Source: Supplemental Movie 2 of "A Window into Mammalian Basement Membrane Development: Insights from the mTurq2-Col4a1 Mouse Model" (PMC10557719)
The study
The authors make a mouse with collagen IV tagged at its own gene and use it to film the basement membrane, the thin matrix sheet under the epidermis, in living embryonic skin.

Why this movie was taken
It follows basal progenitor cells through division in E14.5 and E15.5 mTurq2-Col4a1/+;mTmG/mTmG back-skin explants, untreated. The skin is folded over an agarose ridge and imaged side-on by spinning disk microscopy. Cyan is mTurquoise2-COL4A1 (basement membrane); red is membrane tdTomato (cell outlines). Three examples sit side by side: top row both channels, bottom row cyan only. Epidermis is above the cyan line, dermis below. Asterisks presumably mark the followed cells. The clock (apparently h:min) runs 00:00 to 01:10, 7 min per frame. The caption gives the scale bar as 50 µm, but the related figure uses 10 µm, which fits the cell size better.

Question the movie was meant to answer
What happens to the basement membrane, and to the basal cell's contact with it, while a basal cell divides?

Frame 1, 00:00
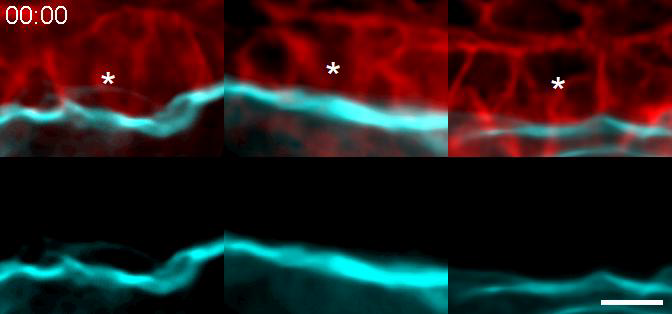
Embryonic epidermis is growing by divisions of its basal progenitors, which sit on a basement membrane of laminin and crosslinked collagen IV, with dermal fibroblasts beneath. In skin generally, integrins tie the basal surface to this sheet, while cadherin junctions hold neighbours together. Entering mitosis, epithelial cells usually weaken substrate adhesion and round up under cortical tension, and whether a daughter keeps its basal contact can influence whether it stays a progenitor or moves suprabasally. The experiment asks whether a dividing cell lets go of the matrix, and whether the matrix bends, thins or breaks as it does.

At the start, the COL4A1 sheet runs unbroken under the epidermis in all three examples, and the marked cells lie just above it, still wedged among neighbours outlined by membrane tdTomato. Their mitotic stage can't be read, since no label marks chromosomes. The sheet is not flat: it dips and rises in the first example and peaks between basal cells in the third, so it probably follows their undersides. A faint collagen IV strand arches over the main line below the first marked cell, perhaps a fold of the sheet seen obliquely. The diffuse dermal COL4A1 signal may be protein in fibroblasts, a likely collagen IV source, or out-of-focus light.

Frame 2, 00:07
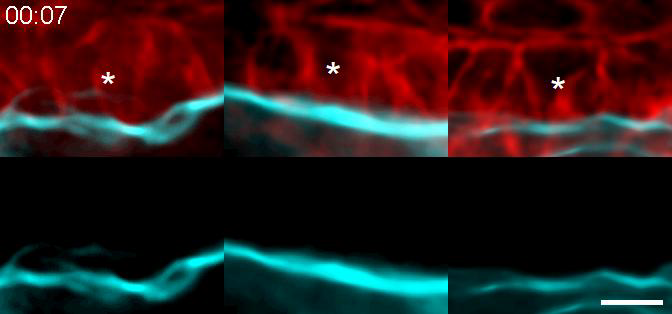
The basal cells remain seated on an unbroken collagen IV sheet, and none of the marked cells has clearly divided. In the third example, membrane tdTomato is brighter just beneath the marked cell, between it and the sheet. Its base may be narrowing as neighbours close in, as happens in early mitotic rounding, but a membrane moving into the optical section would look the same.

The matrix changes most in the first example, where the COL4A1 line splits into two strands below the marked cell, the loop beside it opens, and the faint upper strand shifts sideways. Crosslinked collagen IV usually turns over far more slowly than 7 minutes, so this is probably existing sheet bending or tilting through the section, which supports the earlier fold reading over new deposition. In the second example, the sheet and its brightest stretch shift together, more like tissue drift than remodelling. The third sheet keeps its peak between basal cells.

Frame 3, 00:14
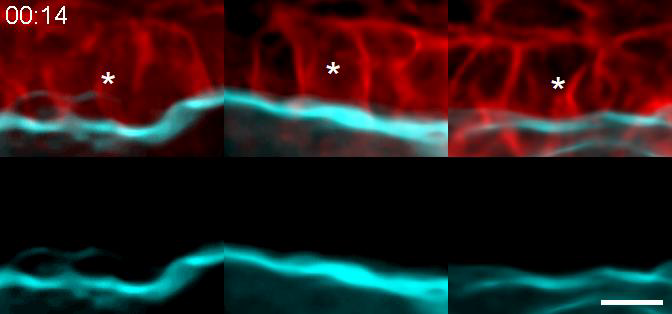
The basal cells still hold their contact with an intact collagen IV sheet, and no cleavage furrow or new membrane crosses any marked cell. In the second example, membrane tdTomato now outlines the marked cell clearly: its two side walls run down to the sheet, so it spans the basal layer and keeps a broad base. The sharper outline may partly reflect a shift in focus, so it is not firm evidence of mitotic rounding. The sheet beneath has become slightly scalloped, probably yielding to local pushing and pulling by the cells.

In the first example, the COL4A1 loop has closed into a smooth band within one interval. Such quick opening and closing fits a flexible sheet tilting through the section, not a hole being cut and repaired. In the third, the bright membrane beneath the marked cell now looks like a curved side border, weakening my earlier suggestion that its base was narrowing.

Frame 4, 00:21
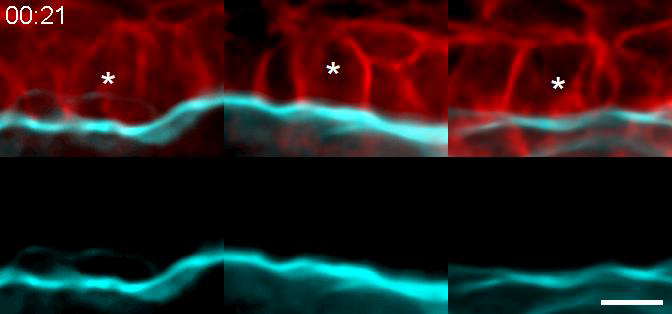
The marked basal cell in the second example is probably beginning to round up for mitosis while its base stays on the collagen IV sheet. Its side wall away from the first example now bows outward and curves over the cell's top, where it was nearly straight, as expected if actomyosin tension is stiffening the cortex and pushing against neighbours. Both side walls still reach the sheet, so any rounding so far involves the upper cell more than its attachment. In the third example, the marked cell looks slightly broader and a neighbour is now outlined as a narrow oval, perhaps squeezed, though a focus shift could do the same. No cell shows a furrow.

The collagen IV sheet stays continuous. Below the second cell its band narrows and a fainter strand separates on the dermal side, while in the first example the faint arch lengthens sideways. Both fit existing sheet tilting through the section better than loss or new deposition.

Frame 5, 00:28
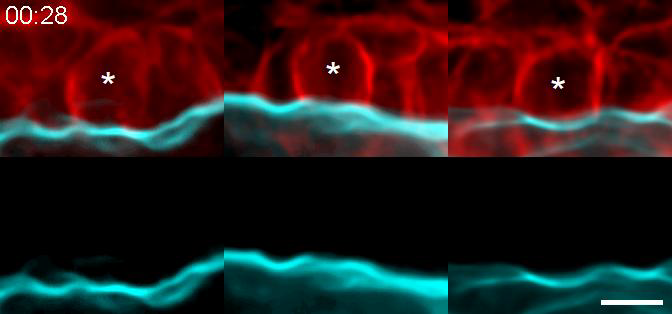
All three marked basal cells now look rounded, probably for mitosis, yet each still rests on the collagen IV sheet. Membrane tdTomato outlines the second cell with both side walls bowed outward and curving in toward the base, where only one bowed before. The third cell's straight side wall has become an arc, and the first cell, previously hazy, has a broad curved border. A contractile actomyosin cortex and rising internal pressure would produce this within one interval. The shared timing probably means the clips were aligned to division. No furrow is visible.

The sheet stays continuous and follows the cells: it cups slightly more under the third, and forms small peaks where a side wall of the first and second meets it. Rounding may therefore press on or pull a compliant matrix, without visibly breaking it or fully detaching the cell. In the first example, the faint COL4A1 arch has mostly vanished while the sloping band splits into two strands, again better explained by sheet tilting through the section than by degradation.

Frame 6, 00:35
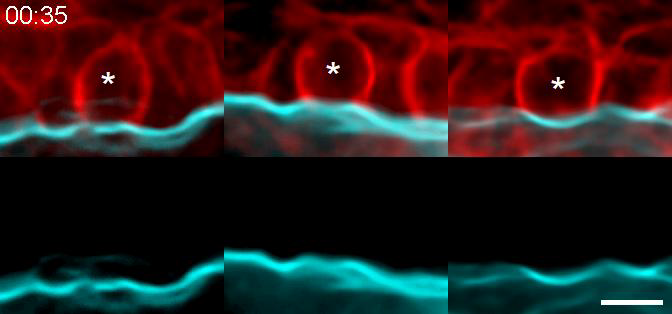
The three marked basal cells are still rounded, most likely in mitosis before cleavage, while remaining seated on the collagen IV sheet. Membrane tdTomato now shows the first cell, hazy until now, as a closed oval whose side walls curve inward to the sheet. The second cell has a fuller dome, and the third is nearly circular; they are about 10 to 13 µm wide if the bar is 10 µm. A stiff actomyosin cortex pushing neighbours aside would do this, probably making room for a spindle, though chromosomes are unlabelled and no furrow is visible.

The sheet follows the third cell's curved underside, and the dip gains a little depth against the neighbouring peak but not against its other shoulder. A shallower dip was already there before rounding, so the cell may be deepening existing relief in a compliant matrix through retained contact, with sheet tilt also possible. Beneath the first cell's side wall, the COL4A1 line dims locally. This could be thinning, but the line also splits and blurs there, so a sheet tilting out of the section is likelier than a break. The faint arch returning over that cell's lower part also favours a moving fold over the matrix being lost and remade.

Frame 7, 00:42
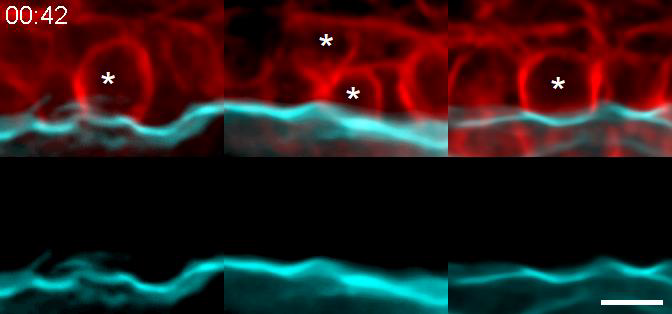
The second basal cell has divided within this 7-minute interval, splitting into an upper, suprabasal-side daughter and a lower one on the collagen IV sheet. New tdTomato-labelled membrane runs obliquely where there was one round cell, so the spindle was probably tilted. In other work on embryonic epidermis, an upper daughter that keeps a basal endfoot after an oblique division usually swings back into the basal layer within an hour (PMC6959978), so suprabasal fate can't be assumed here. The bright membrane junction between the daughters comes down close to the sheet, so the upper daughter could still keep such a foot.

The COL4A1 sheet stays continuous beneath the division. Its small peak, until now under the mother's side wall, sits below the new junction, and a dense band lies under the lower daughter. Such a fast change fits bending or tilting better than synthesis, and cytokinesis evidently doesn't require a visible gap.

The first and third cells remain round and undivided, as does an unmarked neighbour beyond the second pair that has rounded against the sheet. The third's cup loses a little depth on one side but persists. Frayed strands have reappeared beside the first cell, again fitting a tilting fold.

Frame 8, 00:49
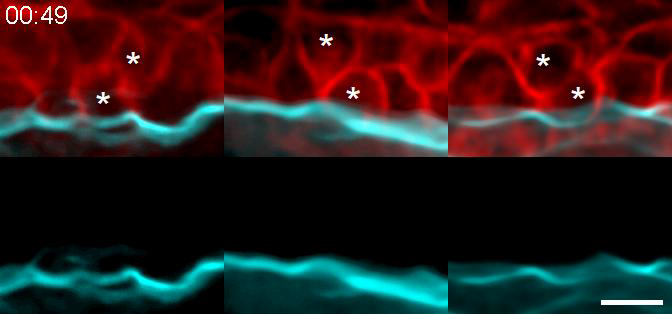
The first and third basal cells have now divided too, each within this interval, and like the second they leave one daughter higher and one on the collagen IV sheet. All three divisions look oblique, with the marked daughters lined up at very roughly 40 to 60° to the sheet, though these examples may have been chosen for that. Beyond the second pair, the unmarked round neighbour is now crossed by membrane above the sheet, leaving a round upper profile and a lower one, so it probably divided as well; it lies at the edge of the view.

In the third example, the upper daughter tapers to a bright tdTomato point just above the sheet, and the neighbours on both sides are more sharply outlined as domes but change little in width. The second cell's upper daughter is now clearly wedge-shaped, its tip reaching down beside the domed lower daughter, which strengthens the idea of a narrow basal foot. The first pair's border is too hazy to judge contact.

The COL4A1 sheet stays continuous beneath all three pairs. It dims under the third's lower daughter and splits into a loop under the first's, with a sharp crest where that daughter's side wall meets it; similar splits have closed before, so tilting remains likelier than damage. The second sheet keeps its peak below the junction, as if still held or pushed up there.

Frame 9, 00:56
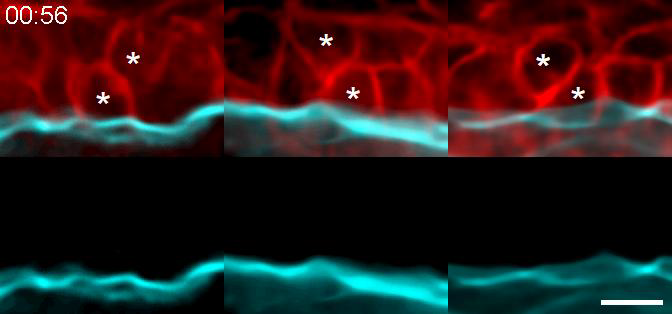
The daughters are settling into a stacked arrangement after cytokinesis, each lower cell keeping a broad base on the collagen IV sheet. In the first example, the previously hazy lower daughter is now a distinct dome whose side walls run down to the matrix, with its sister's curved border above. In the third, membrane tdTomato closes around the upper daughter as a ring, with a bright tapered stalk reaching almost to the sheet. This stalk could be a retained basal foot, or simply pressed-together membranes of the sister and neighbour; basal adhesion isn't labelled. The second lower daughter becomes boxier, its top flattening and its shoulders filling out while its middle does not widen, probably as mitotic cortical tension relaxes and it packs against neighbours.

The COL4A1 sheet remains continuous. Under the third pair it now appears as a bright lower strand and a fainter edge rising to the peak, with diffuse COL4A1 between, as expected if a sloping facet is seen obliquely. The first's loop narrows and its faint arch disappears, again fitting a flexible, tilting sheet. The dome of the neighbour beside the third's lower daughter stays sharply outlined, while the one beside the upper daughter loses part of its outline, probably through focus.

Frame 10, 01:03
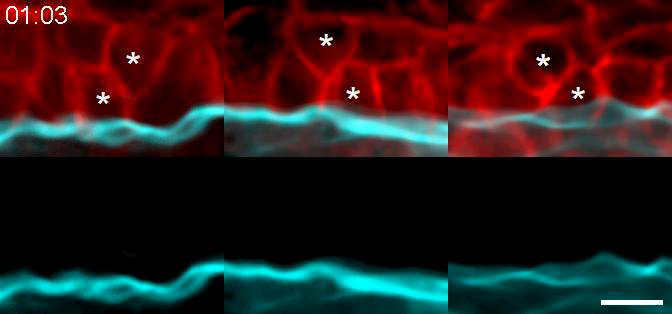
The paired daughters are reshaping into separate tiers, with only the lower cells clearly broad-based on the collagen IV sheet. In the second example, the upper daughter's wedge has rounded into a cup. Membrane tdTomato now makes a Y below it, with a single bright line running down to the sheet between the lower daughter and the opposite neighbour. These two cells probably now meet beneath the upper daughter, which weakens my narrow-foot reading, though a thread-like foot could hide in that line. The first upper daughter shows much the same form: it narrows to a tip about 4 µm above the sheet, if the bar is 10 µm, and a single line continues down along its sister's side wall. The lower daughter there has also narrowed, like a cell packing back into the basal layer. The third upper daughter stays a ring above its bright stalk, and its sister keeps a peaked dome beside it.

The COL4A1 sheet stays continuous. The first's band blurs and its loop persists with a changed outline, while the third's peak rises slightly and the second's persists below its junction, fitting flexing or tilting of existing matrix.

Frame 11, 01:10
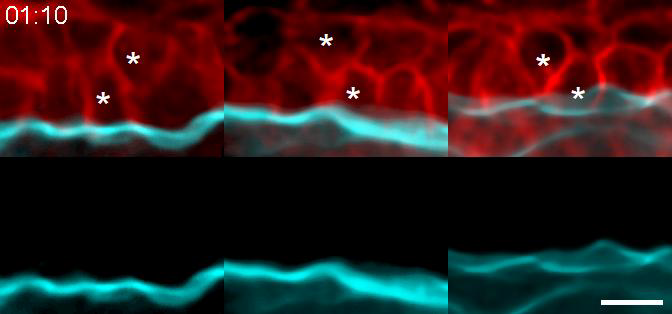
The daughters finish the movie stacked, with each lower cell still on the collagen IV sheet. In the first example, the lower daughter has narrowed further into a slim column with side walls reaching the matrix, and its sister looks rounder above it, though haze hides any residual foot. The second upper daughter's cup widens. In the third, the upper daughter remains tethered to its bright tdTomato stalk, so its basal contact is unresolved, and the neighbour beside the lower daughter keeps the dome it has had since the division.

The first COL4A1 loop closes into one scalloped band, again suggesting a tilting fold. Beneath the third stalk, a strand now has a small offset, but diffuse COL4A1 bridges it, so overlapping folds are likelier than a tear; no later frame tests this. The second sheet's peak remains below its pair. The deeper dermal strand in the third example, present since the start, is more fully in view because the tissue has shifted; it could be vessel basement membrane, which is brightly COL4A1-labelled elsewhere in this skin.

Overall, these progenitors divide on a flexible sheet without visible lasting breakage, and one daughter keeps a broad base.

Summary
Embryonic basal progenitors grow the epidermis by dividing while seated on a flexible collagen IV sheet, which integrins are known to grip. From 00:00 to 00:14 the marked cells sit wedged among neighbours above an unbroken COL4A1 line. The second cell's side wall bows at 00:21. By 00:28 to 00:35 membrane tdTomato outlines all three as rounded cells, probably under mitotic cortical tension, with their lower ends still at the sheet. The sheet's dip beneath the third cell deepens slightly as it rounds. The second cell has divided by 00:42 and the others by 00:49, each leaving one daughter higher and one lower, so all three divisions look oblique; an unmarked neighbour of the second pair probably divides the same way by 00:49. From 00:56 to 01:10 the lower daughters reshape on the sheet, the first narrowing to a column. The first and second upper daughters come to end above a single membrane line, while the third tapers into a bright stalk. COL4A1 strands split and rejoin throughout, most likely existing sheet folding or tilting through the section. Turnover is too slow to explain this: even the fastest region of embryonic hair follicles needs over 3 hours to replace half its collagen IV (PMC11629887).

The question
The movie answers this partly. At this resolution the basement membrane stays continuous through rounding (00:28, 00:35), division (00:42, 00:49) and daughter reshaping (00:56 to 01:10). It bends, and local dimming or splitting doesn't develop into a lasting gap, although the small offset at 01:10 has no later frame to test it. Each mother stays next to the sheet at 00:35, and one daughter remains broadly seated there afterwards. The upper daughter's contact is unresolved: the first and second probably lose any broad contact by 01:03, while the third's stalk could be a retained foot. Proximity also isn't adhesion, since no integrin is labelled, and small holes or thinning could be missed.

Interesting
1. The sheet bends where cells meet it, and not all of this relief relaxes after division. The third's dip, present from 00:00, gains less than 1 µm (if the bar is 10 µm) against the neighbouring peak during rounding, and the second's peak follows the daughters' junction and persists to 01:10. Cells may pull or press on compliant matrix through retained adhesion. Confidence is low to moderate, because tilt and tissue movement could contribute. Volumetric imaging with myosin inhibition or integrin blocking would test it.

2. The third upper daughter keeps a tapered tdTomato stalk almost to the sheet (00:56 to 01:10). In other work at E14.5, most oblique divisions keep such an endfoot and swing back to planar within an hour (PMC6959978), so this cell might yet rejoin the basal layer instead of delaminating; the pairs are still stacked when the movie ends, 21 to 28 minutes after their first divided frames. Confidence is low, since sister and neighbour membranes may simply overlap. Mosaic membrane labelling with an integrin reporter, followed for hours alongside keratin 10, would separate return from delamination.

3. In the first example, faint COL4A1 arches rise into the epidermal side and change between frames (00:00, 00:21, 00:35). They could be sheet wrapping the bases of cells in neighbouring planes, or loose collagen IV strands. I favour folds, moderately. Fast z-stacks would separate these, and photobleached marks would test whether material moves or is replaced.

